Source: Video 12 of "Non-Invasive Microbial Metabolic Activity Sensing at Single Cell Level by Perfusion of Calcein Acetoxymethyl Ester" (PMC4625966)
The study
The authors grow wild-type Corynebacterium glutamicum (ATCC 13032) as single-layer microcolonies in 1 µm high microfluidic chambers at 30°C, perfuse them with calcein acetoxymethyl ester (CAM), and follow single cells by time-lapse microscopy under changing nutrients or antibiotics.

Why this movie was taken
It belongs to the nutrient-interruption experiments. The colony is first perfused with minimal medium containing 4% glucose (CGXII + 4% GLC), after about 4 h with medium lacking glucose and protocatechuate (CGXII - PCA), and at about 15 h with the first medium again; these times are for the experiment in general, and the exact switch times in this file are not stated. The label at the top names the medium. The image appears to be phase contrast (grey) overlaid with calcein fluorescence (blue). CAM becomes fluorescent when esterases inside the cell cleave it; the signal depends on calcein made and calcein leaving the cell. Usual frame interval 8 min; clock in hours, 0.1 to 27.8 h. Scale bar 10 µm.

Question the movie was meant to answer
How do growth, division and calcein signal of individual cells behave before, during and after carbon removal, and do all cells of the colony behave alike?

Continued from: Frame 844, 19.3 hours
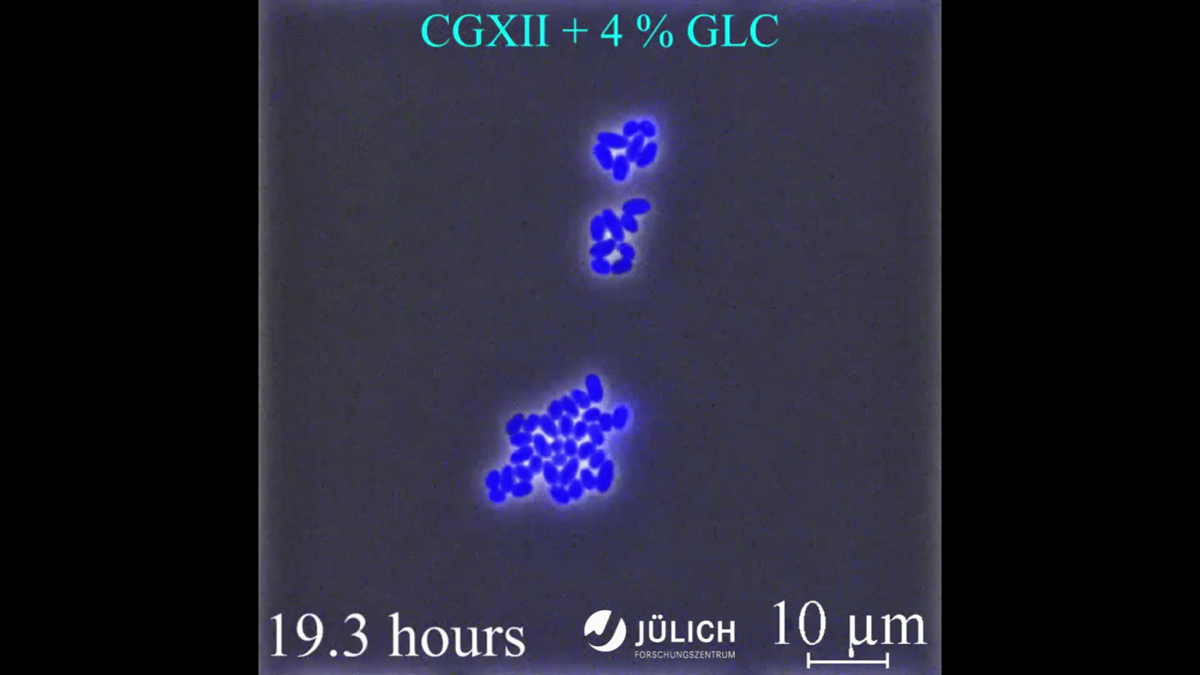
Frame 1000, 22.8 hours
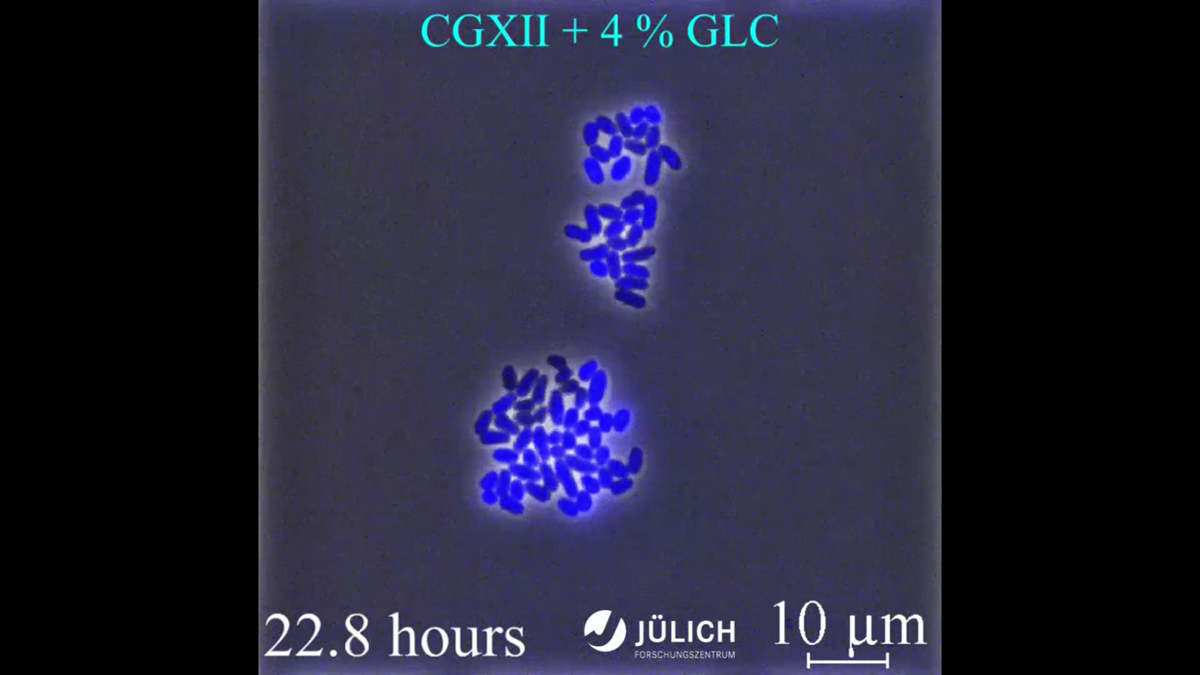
The refed clone is now growing again, led by cells that have cleared calcein. Both detached groups roughly double to about 15 and 17 cells, and the main cluster goes from 33 to between 55 and 60, mostly after 20.4 h. The area of saturated cells falls from about nine tenths of the clone to little more than half. At one margin of the main cluster, neighbouring rods elongate and dim from about 20.4 h, split into V-shaped pairs by 22.1 h, and leave a dark patch of probably related daughters by 22.8 h. Dye loss there precedes division, supporting re-energized export, with dilution by growth adding to it; lower CAM entry or cleavage remains possible.

Growth alone does not guarantee clearance, because some interior cells lengthen yet stay saturated. Other cells barely change: a stubby bright pair in the farther group and another at the opposite margin of the main cluster neither lengthen nor divide. Bright and dark cells lie micrometres apart in the same medium, so differing internal states, perhaps inherited within lineages, probably set the lag. The unresponsive cells keep dye inside intact membranes, but could be dormant, slow or no longer viable.

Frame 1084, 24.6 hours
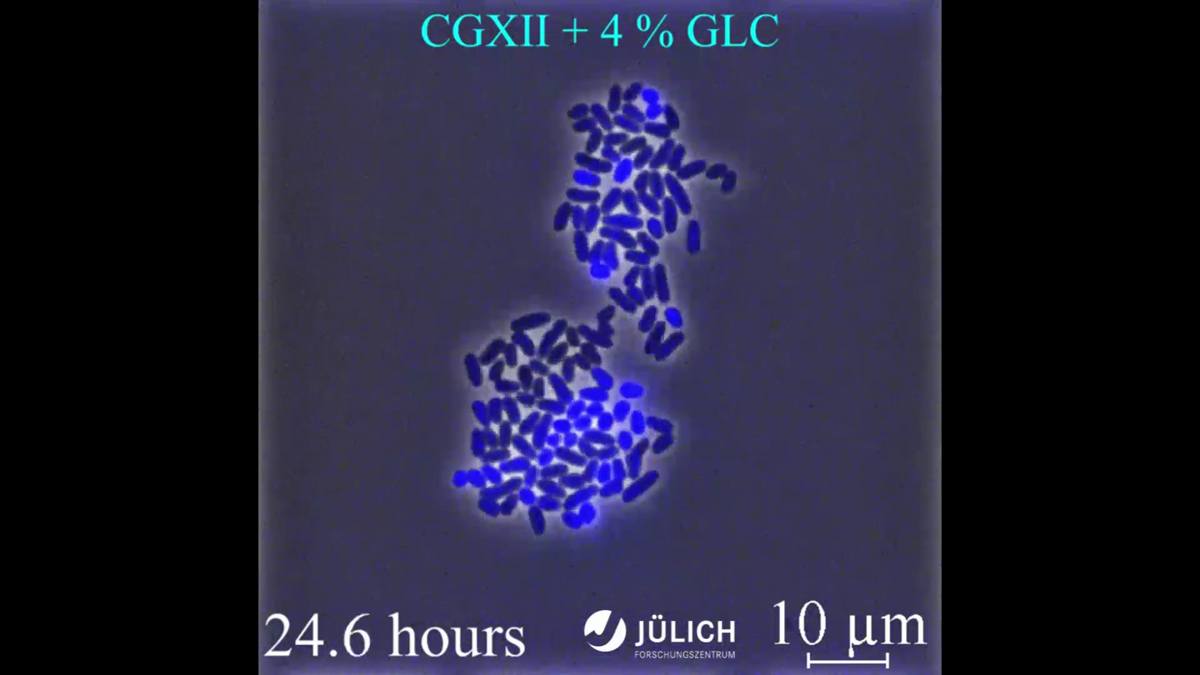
The recovered cells are accelerating, and their offspring are overtaking the clone. The two detached groups together go from about 32 cells to roughly 55 in 1.8 h and merge as daughters fill the gap; the main cluster expands from just under 60 to about 90. The whole clone thus doubles in about 2.5 h, still slower than before starvation, but this average includes many cells that do not divide. Many daughters are rods again, so elongation now keeps up with division, unlike during reductive division.

Dim cells spread in two ways: the dark patch in the main cluster multiplies, and longer cells among its bright interior neighbours also lose calcein. Saturated cells fall from more than half of the clone's area to about a fifth. Some cells that earlier grew while saturated may therefore have been clearing hidden dye, through renewed export plus dilution by growth.

Small round cells inside that cluster, and stubby pairs at the margins, stay bright with little growth. Growing neighbours probably push them about. Their intact envelopes still hold dye, but whether they are dormant or no longer viable remains open.

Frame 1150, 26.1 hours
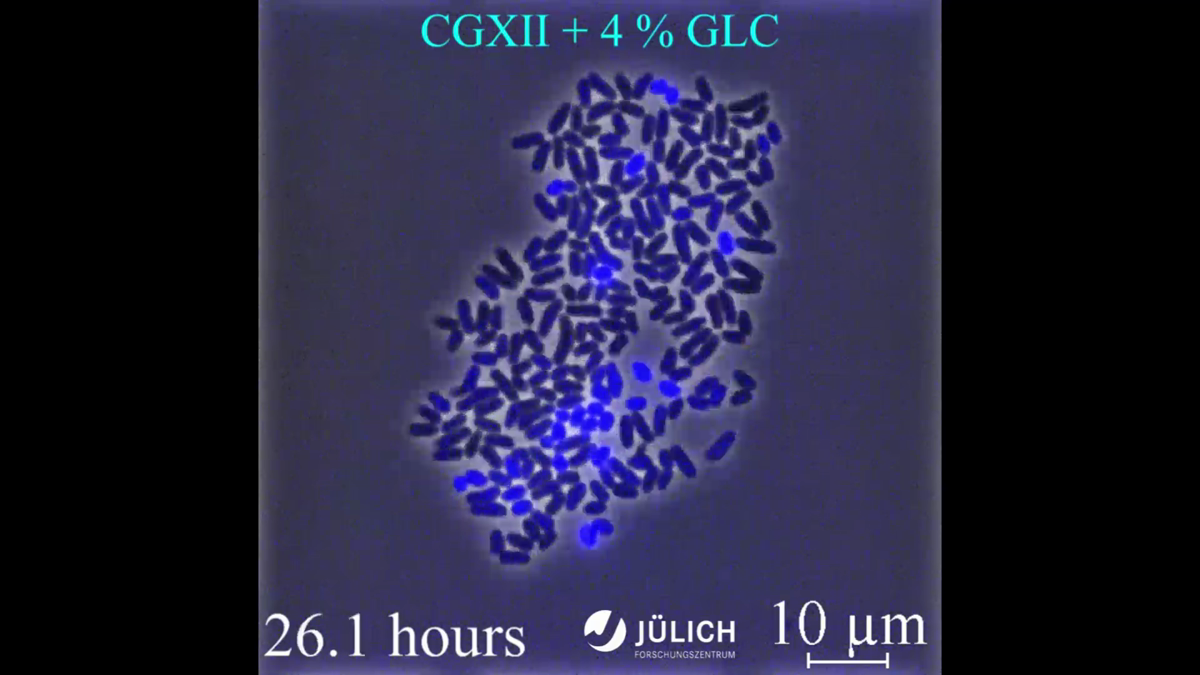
The regrowing lineages now dominate the clone, while the unresponsive cells become a shrinking minority. Roughly 150 cells become about 260 in 1.5 h, almost all of the gain being dim rods. That whole-clone doubling time, just under 2 h, includes cells that do not divide, so the active lineages are probably back near their original pace. Snapping daughters form V-shaped pairs and parallel stacks, and by 25.6 h dim cells have filled much of the gap between the formerly detached groups and the main cluster.

The small round cells in the main cluster stay saturated and do not obviously multiply. Their patch loosens at one edge after 25.6 h, probably because growing neighbours push through, and a stubby bright pair is left just outside the lower margin. Glucose reaches neighbours a micrometre away, so local starvation is unlikely. Without growth to dilute calcein or apparently enough energy to export it, these cells keep their dye. Retention shows that the envelope still holds, but cannot separate dormancy from death.

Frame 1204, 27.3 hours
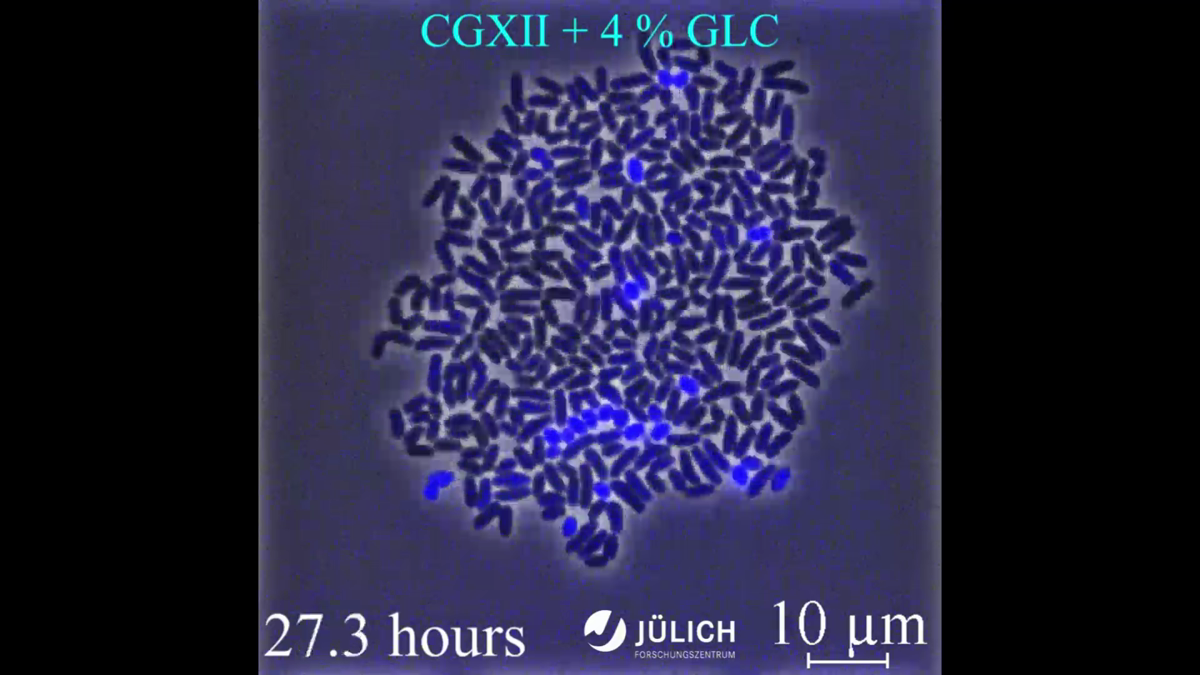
The active lineages keep growing exponentially: roughly 260 cells become about 400 in 1.2 h, a doubling time near 2 h and close to the pre-starvation pace. Snapping daughters fill the remaining notch by about 26.9 h, so the once scattered groups form one compact, roughly round monolayer.

Most saturated cells behave as passive cargo. Expanding rods squeeze the small round cells from a loose patch into a curved row by 27.3 h, with little sign of enlargement or division. A bright pair below the cluster shifts more than 10 µm along the margin before rods reach it, while another is pushed clear of the edge.

A few saturated cells do recover late. A bright ring of bent cells beside the patch breaks into shorter daughters by 26.5 h, about eleven hours after refeeding, and these dim over the next half hour. Here division accompanies clearance, so renewed export and dilution can both act, and cells can start dividing while still saturated. Saturated cells now cover only about 4% of the clone's cell area, down from 9% at 26.1 h, mainly through outgrowth but also through such late clearance. For the small round cells, dormancy and death remain unresolved.

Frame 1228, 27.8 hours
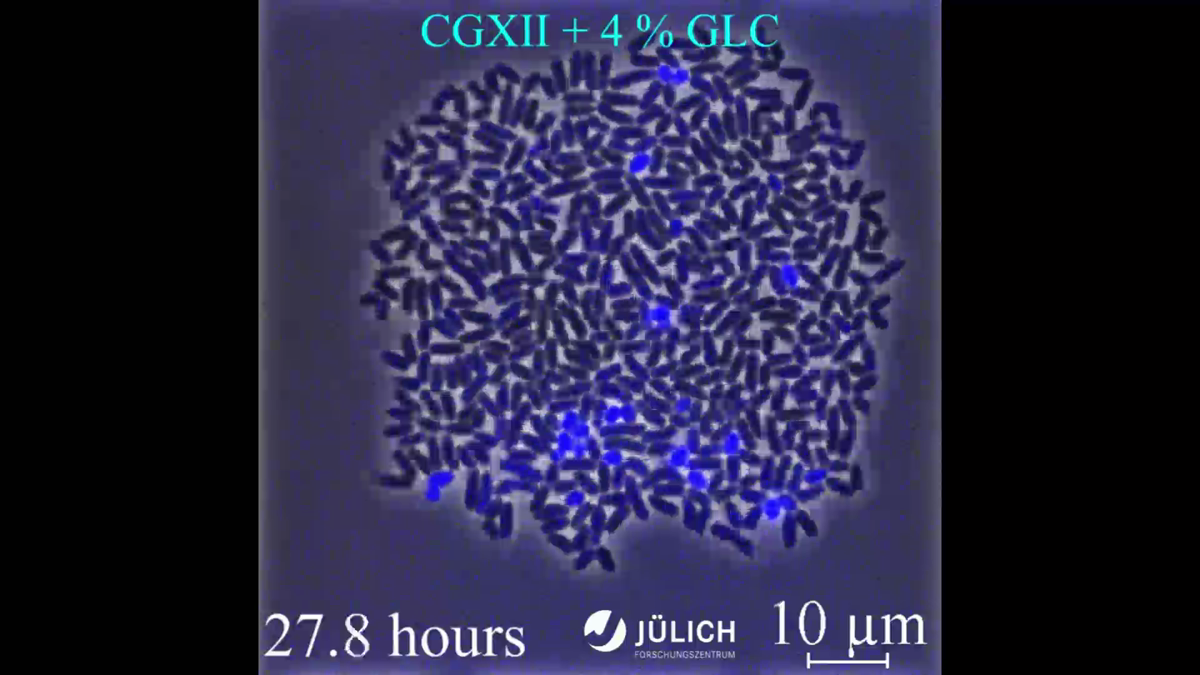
The refed clone ends as an actively growing majority carrying about 20 calcein-retaining cells. Dim rods keep elongating and snapping into V pairs and stacks, raising roughly 400 cells to about 500 in half an hour, a pace consistent with the original doubling time. The packed monolayer broadens toward the detached bright pair, whose position barely changes.

Retaining cells show no clear division. The curved row of small round cells loosens into a compact clump and a separated pair by the last image, probably because surrounding rods push between them. A small bright pair in the upper colony, unchanged for an hour, fades within one imaging interval at 27.4 h without lengthening, too fast for growth dilution; sudden export or membrane leakage could do this.

The clone therefore answered carbon loss with calcein retention and with slow growth that division outpaced, then recovered unevenly. The roughly 20 bright cells are under 5% of the colony, but set against the 45 or so cells that were refed they could represent up to two in five of them: the minority looks small mainly because the others multiplied. Retention marks poor growth here, but does not distinguish dormancy from death, and the rest may yet recover.

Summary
Corynebacterium glutamicum* cleaves CAM with cytoplasmic esterases, so its calcein reflects dye made minus dye exported, leaked or diluted. On glucose, two founders became ten cells by 3.7 h (doubling about 1.6 h by number, 1.7–2.0 h by area); calcein dropped within 0.6 h and then held moderate. Carbon was withdrawn between 3.4 and 3.7 h. By 4.0 h every cell had brightened to saturation, probably because export lost its energy supply. Growth paused until about 4.9 h and then resumed slowly: cell area roughly doubled by 14.4 h while ten cells became about 45 (23 by 7.5 h, 37 by 10.9 h), so rods became stubby.

Glucose returned between 15.2 and 15.6 h, and the glow around the cells collapsed by 15.8 h, before visible growth. A few cells divided from 16.4 h, but clear expansion followed 20.4 h, led by cells that had lost calcein. The clone doubled in about 2.5 h around 24 h and in about 2 h by 26 h. Roughly 500 cells, mostly dim rods, filled the monolayer by 27.8 h, with about 20 calcein-retaining cells carried among them.

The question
The movie answers this partly. It clearly shows that growth and calcein change with carbon supply and that cells recover unequally. Before removal, cells grow and keep moderate, fluctuating calcein (0.1–3.7 h); during starvation, all retain calcein while slow growth and faster division continue and fade (4.0–14.4 h); after refeeding, dye loss starts within minutes but regrowth takes hours, and dim growing rods lie beside bright, small cells (22.8–27.8 h). Calcein retention therefore tracks poor growth, though imperfectly: starved cells grew while saturated, as did some refed ones.

A second carbon-free recording repeats the rise, the slow starved growth and the loss on refeeding. With glucose kept and only PCA removed, the medium change brightens cells partly and briefly, so carbon loss is needed for lasting saturation. Saturation hides differences during starvation, and dormancy, death and the mechanism of dye loss remain unresolved without a dye-free control.

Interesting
First, starved cells increased more than fourfold in number on about one doubling of area. *C. glutamicum* stays at least diploid when starved [PMC5461407], which could permit the extra divisions, but the added area needs carbon. Reserves, recycled material and traces in the medium are all possible. A nucleoid label, glycogen-deficient mutants and a chamber with no dye would test it, since CAM hydrolysis itself releases small carbon compounds.

Second, the smallest, roundest cells after refeeding seem most likely to stay bright and undivided. The final bright cells are under 5% of the colony but could represent up to two in five of the refed cells, because the others multiplied. I am moderately sure of the size association, which I did not measure cell by cell, but not of its cause. Tracking cell size and DNA content at 15.2 h against later lag would test it, and propidium iodide would identify membrane-compromised cells.

Third, the refed clone appears to lose much of its calcein within about 20 minutes, yet most cells need hours to divide. Export may regain energy long before growth machinery is rebuilt; late clearance varies, since one bright ring divided as it dimmed (26.5 h) while a small pair faded abruptly at 27.4 h without growing. My confidence is moderate for the early loss and low for its cause. Unsaturated calcein, an ATP reporter and transporter mutants or inhibitors would separate export from leakage.

